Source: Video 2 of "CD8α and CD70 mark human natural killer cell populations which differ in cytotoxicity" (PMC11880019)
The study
The authors compare human NK cells that differ in how well they kill cancer cells, and test whether two surface proteins, CD8α and CD70, relate to that difference. Blood NK cells from healthy donors are expanded in IL-2, sorted by these markers and mixed with target cells.

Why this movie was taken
It is one of four time-lapse movies of NK cells with 721.221 target cells (a transformed human B cell line). The file has no caption; it probably shows one of the four sorted subsets, but which one is not stated. Target cells carry calcein green and NK cells calcein red-orange; TO-PRO-3 in the medium fluoresces when it binds DNA of dead cells. The display colours are not explained: green should be targets, blue probably NK cells and red or magenta probably TO-PRO-3. Single panel, widefield, 10x objective, in wells coated with Geltrex matrix. The methods give 3 min intervals for 5 h; the printed clock here runs from 0 to 59 min. The bar is probably 50 µm, as in the related figure.

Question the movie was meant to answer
How does an individual NK cell interact with target cells over time, and what happens to the targets?

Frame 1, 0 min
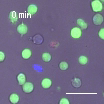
One strongly labelled natural killer (NK) cell lies among many 721.221 B cells. This target line is largely missing HLA class I, so it gives the NK cell's inhibitory receptors little to bind and is readily killed. An NK cell normally crawls until it touches a target, adheres through integrins such as LFA-1, and weighs activating against inhibitory signals. If activation wins, it moves its lytic granules to the synapse and releases perforin and granzymes, then may detach and attack again. Death receptor ligands offer a slower route.

The dyes report the outcome: an intact target retains calcein, while a permeabilised one leaks it and lets TO-PRO-3 reach its DNA.

At 0 min the presumed NK cell lies free between several targets, touching none. Its elongated outline, about 17 µm long, suggests that it is already migrating on the Geltrex, though one frame cannot show movement. Most targets are round, calcein-bright and TO-PRO-3-negative, so their membranes are intact. Cell death is not zero at the start: one shrunken remnant near the NK cell carries weak, probable TO-PRO-3 signal. A few round cells have little target calcein. At least one of them carries faint NK dye, so it is probably a second, weakly labelled NK cell; a pale granular one without NK dye may be poorly loaded or already leaky. Neither the remnant nor the leaky cell can be credited to this NK cell.

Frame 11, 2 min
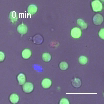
No biological time has passed: the printed clock still reads 0 min, so these frames most likely repeat a single acquisition. The NK cell keeps the same outline and position, still touching no target, and no 721.221 cell has lost calcein or gained TO-PRO-3 signal.

This stillness therefore does not show that the NK cell is stationary or that it is ignoring its neighbours. Whether its elongated shape reflects active crawling remains untested, and the next genuinely new time point will be the first to show it.

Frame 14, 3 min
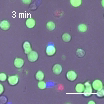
The NK cell has moved from searching to contact. Measured against neighbouring targets, because the whole field has been reframed, it has covered roughly 20 µm in 3 min, about 7 µm/min. That confirms active migration, as its elongated shape had suggested. It now overlaps the calcein-bright 721.221 cell nearest its leading end, lying partly over or under it. At this stage, integrin adhesion and receptor sampling are probably under way, but overlap in widefield does not prove a lytic synapse. The target remains round, calcein-filled and TO-PRO-3-negative, so its membrane is still intact.

A second strongly labelled NK cell, newly in view, abuts another intact target. The strongly TO-PRO-3-positive dead cell beside it was out of view earlier, so its killer is unknown.

The pale round cell that carried faint NK dye at 0 min has elongated and moved about 15 µm, which supports its being a living, weakly labelled NK cell rather than a leaky target.

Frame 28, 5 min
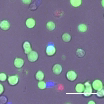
No new biological time appears to have passed. Every cell, including the motile NK cells, keeps exactly the same outline and position, and the printed clock stays at 3 min before disappearing, so this is most likely the same acquisition held on screen. The first NK cell's stillness on its target therefore cannot be read as the migration arrest that normally accompanies a firm synapse. Likewise, the target's retained calcein and lack of TO-PRO-3 signal say nothing new about whether it has resisted attack.

The held view does show polarity in the second presumed NK cell: its broad end is pressed against an intact target, while a thin tail, probably a uropod, points back toward the TO-PRO-3-positive dead cell. That would fit an NK cell that has left one target for the next, but it may simply have crawled past a cell that was already dead.

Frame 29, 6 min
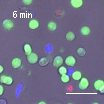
The first NK cell has probably delivered a lethal hit. The calcein-bright 721.221 cell it overlapped is gone, and a granular, calcein-poor cell lies about 20 µm away with a faint, pale bleb bulging toward the NK cell. Calcein loss within one 3 min interval fits perforin pores better than death-receptor killing, which usually takes longer, and blebbing or swelling together with calcein loss is how lysis is scored in other NK-cell imaging with these dyes (PMC3945532). The pale cell is not yet TO-PRO-3-positive, so dye may still be accumulating on its DNA. Its identity is inferred across a gap, but the other pale cells in view at 3 min can still be found elsewhere, and none was close enough to crawl here, so a killed target is the simplest reading. The NK cell has rounded and lies where its target was, as if the two are separating.

The second NK cell now sits among several calcein-bright targets. If the touching pair is the one it abutted earlier, they moved together roughly 30 µm relative to neighbours, probably towed by adhesion, although loose targets also drift. These targets remain intact, so contact has not yet meant killing there.

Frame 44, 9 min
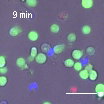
The first NK cell has stopped travelling and sits between two cells: it is displaced only about 4 µm relative to stable neighbours, as expected when contact overrides crawling. On one side is a pale, granular cell, probably the one seen at 6 min, now rounder and ghost-like. That fits a permeabilised, swelling target, but TO-PRO-3 remains undetectable, so its death is unconfirmed. On the other side is a calcein-filled target with a tapered end. Both cells shifted about 20–25 µm the same way, perhaps pulled in by the NK cell. The separation suggested earlier was therefore not lasting, if this is the same pale cell.

The second NK cell advanced about 25 µm with its cluster of targets, suggesting that adhesion tows them. A dim, irregular calcein-containing lobe has appeared beside it, possibly a bleb from an injured target, but similar protrusions on targets without visible NK contact make this weak evidence of attack.

A third NK cell, touching no target, moved about 20 µm and became compact, showing that search continues elsewhere.

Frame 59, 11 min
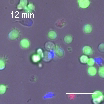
The first NK cell has probably struck a second target. The large, calcein-filled 721.221 cell that lay beside it at 9 min is gone, and a calcein-poor cell of similar size now occupies its place among the same neighbours, partly overlapped by the NK cell. The earlier ghost remains alongside. Such abrupt calcein loss again fits perforin pores, and two victims would mean serial killing. The target with the tapered end is also dimmer and ragged, perhaps starting to leak. However, neither pale cell shows TO-PRO-3, even the one pale since 6 min, so late dye entry or misidentification remains possible.

The second NK cell still touches a calcein-bright target, whose membrane is therefore intact. Its cluster shifted about 30 µm, but a nearby pale cell without clear NK contact shifted similarly, so passive drift now rivals the towing I proposed earlier.

The third NK cell has re-elongated and travelled nearly 30 µm, still touching no target.

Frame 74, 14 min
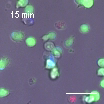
The first NK cell is engaging a new, still calcein-filled 721.221 cell while staying close to its earlier contacts. It has barely travelled relative to stable neighbours and now overlaps a bright, angular target. That target and its irregular partner are probably the pair that lay on the other side of the pale cell at 12 min, having moved roughly 25–40 µm. The NK cell may have pulled them, but they could also be loose and drifting.

Such mobility means that position alone cannot identify the second victim. The count still favours a second kill: two pale cells now lie in this group where one lay at 9 min, no other pale cell was near enough to arrive, and one fewer calcein-filled cell surrounds them. A target slipping out of view could mimic the missing cell, but not the extra pale one. The pale cell under the NK cell is now a faint outline, largely hidden, with a small pale bleb beside it; the earlier ghost persists. Neither is clearly TO-PRO-3-positive, so lysis remains probable rather than proven.

The tapered target has regained its calcein signal, with a brighter lobe, so the leakage I suggested is unsupported. Two targets without visible NK contact have also become lobed or tapered, so shape change alone does not indicate attack. The second and third NK cells are no longer in view.

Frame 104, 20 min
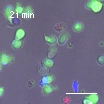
The first NK cell leaves the pale cell beneath it and commits to the next target. At 18 min its body already overlaps a calcein-bright 721.221 cell while a narrow trailing extension, probably a uropod, still crosses the pale cell; by 21 min that tail has retracted. The NK cell and its target have advanced about 25 µm together, as expected for adhesion and towing, though neighbouring cells moved the same way. The target remains calcein-filled and TO-PRO-3-negative, so six minutes of contact have not visibly breached its membrane.

The uncovered pale cell is full-sized and granular, with a pale bleb beside it at 18 min, and the earlier ghost also carries a pale swelling at one end by 21 min. Both fit permeabilised cells whose membranes are ballooning. Yet neither has gained TO-PRO-3 signal, so two kills by one NK cell are probable but unconfirmed.

Another strongly labelled NK cell enters, crawling roughly 7 µm/min without touching a target. A weakly labelled, probable NK cell elongates, then rounds beside an intact target, perhaps beginning an encounter.

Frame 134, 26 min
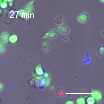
The first NK cell is now gathering its neighbours rather than moving between them. By 24 min the target that lay beyond the pale cell has joined its cluster, and by 27 min it has moved about 25 µm toward the NK cell relative to stable neighbours, while the other pale cell stayed nearly in place. This favours adhesion and pulling over the passive drift I raised earlier.

The pale granular cell bears a clear, rounded bleb at 24 min, as a permeabilised cell would when water enters and the membrane lifts off its cytoskeleton. At 27 min only a dark, angular edge is visible, merging with older debris; targets now overlie it, so its true size cannot be judged. The gathered targets turn ragged and one small calcein-containing fragment lies apart, but the cluster's total calcein hardly changes between 24 and 27 min. Their deformation therefore fits crowding and pulling at least as well as injury, and no TO-PRO-3 signal appears.

Two tapered targets round up, then elongate again, so their shape changes are reversible rather than signs of dying. The other strongly labelled NK cell keeps searching at about 7–8 µm/min without contact.

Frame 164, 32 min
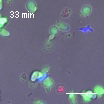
The first NK cell is drawing its next target into close contact. It has stayed almost in place, while the calcein-bright 721.221 cell next to it moved about 15 µm between 30 and 33 min and became kidney-shaped against it. This supports adhesion and pulling, although a drop in the target's own attachment could contribute. The NK cell now lies stretched between that target and a second calcein-filled one; both remain TO-PRO-3-negative, so contact has not visibly breached either membrane. The second target bears a small calcein-containing lobe, but lobes elsewhere have been reversible.

The pale granular cell is full-sized and separate from the old debris at 30 min, so its angular outline at 27 min was overlap. At 33 min only a faint ghost remains near its place, perhaps from further loss of contents, though overlap obscures this. The missing TO-PRO-3 signal still leaves its death unconfirmed.

The other strongly labelled NK cell crawled at about 6–9 µm/min and now extends several pointed protrusions, still without contact, as if probing directions.

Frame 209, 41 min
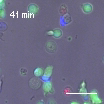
The other strongly labelled NK cell has ended its search and probably killed a target, the clearest candidate kill so far. By 36 min it had crawled roughly 35 µm, faster than before, to overlap a calcein-filled 721.221 cell. By 39 min it had become compact, as expected when a synapse replaces crawling, and the target had separated from its round neighbour and dimmed. By 41 min the target was granular and nearly empty of calcein, with the NK cell curved around it. Calcein loss about 5 min after first contact fits perforin pores better than slower death-receptor killing. TO-PRO-3 is not yet evident in this target; the adjacent positive cell was already dead.

The first NK cell still holds several calcein-filled targets, two of them ragged but not visibly leaking. The pale granular cell beside it is again fully visible, round and about 19 µm wide, fitting a swollen, permeabilised ghost, so the faintness at 33 min was not continuing collapse. Near another NK cell, a target stretches and tapers while retaining calcein, so its deformation alone does not show injury.

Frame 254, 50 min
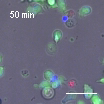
The first NK cell stays engaged and packs its targets more tightly, but no additional kill is clear. It shifts only about 10 µm while the calcein-filled 721.221 cells and the pale ghost close around it. The ghost disappears behind a bright, round calcein signal at 47 min, then reappears as a whole cell at 50 min, so this was overlap with a target rather than dye recovery. One target beside the NK cell seems to split into a compact, calcein-rich part and a dimmer, ragged part. This may be early injury, although overlap could produce the same appearance.

The second attacker becomes compact and round, still touching its calcein-poor target. That cell extends a large pale lobe at 44 min, then rounds again, as a permeabilised, ballooning cell might. About 9 min after calcein loss, it still lacks clear TO-PRO-3 signal, so the kill remains probable. A TO-PRO-3-positive dead cell also moved about 14 µm without visible NK contact, so the pulling I favoured at 26–33 min could include passive drift.

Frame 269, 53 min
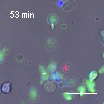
The first NK cell is crawling again without releasing its targets. Relative to debris and the TO-PRO-3-positive dead cell, which barely move, the NK cell advances roughly 20 µm. Its calcein-filled targets and the granular ghost beside them travel about as far in nearly the same direction, supporting towing by adhesion. However, the other pale cell, round and lying apart, shifts similarly without visible NK contact, so drift of loosely attached cells still contributes. The NK cell has stretched between its targets, and the move brings it to a weakly labelled, elongated cell of uncertain type.

The targets are more drawn out but still hold calcein, so contact and pulling have not visibly breached them. The two pale cells must be kept apart. The one lying apart is the probable first victim, pale since 6 min; the ghost carried with the cluster is the probable second, pale since 12 min. The ghost is round, granular and nearly calcein-free, yet has at most a trace of TO-PRO-3 signal after about 40 min. This does not rule out death: in other movies of this study, swollen, calcein-free targets beside an NK cell stay without clear TO-PRO-3 signal for at least 17 min, while similar neighbours stain.

The second attacker remains compact against its calcein-poor target, also TO-PRO-3-negative about 12 min after calcein loss.

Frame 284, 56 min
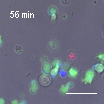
The first NK cell lets go of part of its cluster and settles into new contacts. Relative to nearly stationary debris, it moves about 13 µm and changes from stretched to compact, as expected when crawling gives way to adhesion. Two calcein-filled targets stay beside it, but the granular ghost shifts about 8 µm the opposite way and separates, so any bond that towed it has broken or was never firm. The weakly labelled cell, identified by its position, has rounded against the NK cell, still of uncertain type.

A calcein-bright 721.221 cell has rounded near this group after moving about 18 µm, apparently not yet touching the NK cell. The pale cell lying apart moved as far without contact, so pulling is not required. TO-PRO-3 marks only the cell that was already dead. That cell, nearly fixed in the last interval, now shifts about 11 µm, so even dead cells without visible NK contact are displaced here.

The second attacker is out of view, so its probable kill stays unconfirmed.

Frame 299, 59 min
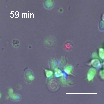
The first NK cell ends the hour by taking on a new target. Relative to debris it crawls about 14 µm, stretches, and wedges against the calcein-bright 721.221 cell that lay just out of reach at 56 min. That target moved only about 6 µm, so the NK cell mostly closed the gap itself. It leaves the weakly labelled cell almost where it was, so the adhesion suggested at 56 min was brief or weak.

The new target keeps its calcein but extends a thin spike, probably a retraction fibre or filopodium, rather than evidence of injury. A ragged target now under the NK cell's other end looks dimmer, perhaps starting to leak, though flattening or defocus could do the same. The granular ghost, which had fallen back at 56 min, moves about 26 µm and again lies against targets of the cluster. It has either been caught up again or rolled with them. The pale cell lying apart, probably the first victim, shifts only about 7 µm, so this movement is not a drift shared by all loose cells.

TO-PRO-3 clearly marks only the cell that was already dead. The movie therefore shows repeated, short-lived engagement with several targets. Two kills by this NK cell, at 6 and 12 min, are probable from calcein loss and blebbing but lack dye confirmation.

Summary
NK cells crawl until they meet a target, adhere, and release perforin and granzymes if activating signals win. Calcein loss and TO-PRO-3 entry should then report membrane failure. The followed NK cell was free and elongated at 0 min and overlapped a 721.221 cell by 3 min, after crawling at about 7 µm/min. At 6 min that calcein-filled cell had been replaced by a pale, granular, blebbing one, its probable first victim. At 12 min a second pale cell appeared under the NK cell and later blebbed, probably a second victim, though targets moved between frames. From 15 min it stayed mostly among targets, leaving the second pale cell for a calcein-filled one by 21 min, lying between two such targets at 41 min, and wedging against a new one at 59 min. These later contacts mostly kept their calcein. Another NK cell crawled freely until about 33 min, touched a target by 36 min and curved around it, nearly calcein-free, at 41 min. TO-PRO-3 clearly marked only cells that were already dead when first seen.

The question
The movie answers the question partly. It shows clearly that one NK cell alternates crawling with contact, visits several targets and often holds more than one (3, 21, 41 and 59 min). Its kills came early, if at all: two probable ones within 12 min of the start, then about 47 min of contacts without another clear calcein loss. The most continuously followed kill belongs to another NK cell (36–41 min), whose target lost nearly all calcein within about 5 min of contact. All three victims lack clear TO-PRO-3 signal, and both early ones depend on identity across a 3 min gap. Serial killing is therefore probable but unproven here; IL-2-activated NK cells are known to kill 721.221 cells serially (PMC1828617). With the subset unstated, the movie cannot link CD8α or CD70 to killing.

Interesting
1. The second pale ghost swells to about 19 µm, larger than most intact targets, yet shows at most a trace of TO-PRO-3 about 47 min after it appeared (41 and 59 min). Other movies of this study contain similar calcein-free ghosts that stain late or not within view, so slow or weak dye signal is more likely than survival. I am fairly confident of lysis but not of why the DNA stays dark. A nuclear label and a second death dye would help.

2. Scattered targets become clusters by 59 min. NK cells may gather them, but B cells may also adhere to each other and drift; in another movie of this study a large clump of targets forms away from any strongly labelled NK cell. Clustering is clear, its cause is not. Target-only wells, inert beads to measure drift, and LFA-1/ICAM-1 blockade could separate these causes.

3. Round targets grow lobes, tapers and spikes, some reversibly and without visible NK contact (15–59 min). This probably reflects attachment or motility on Geltrex, though soluble NK signals or early injury are possible. I am moderately confident that shape alone does not report killing. Targets alone, NK-conditioned medium, uncoated wells and a caspase or granzyme reporter would test this.

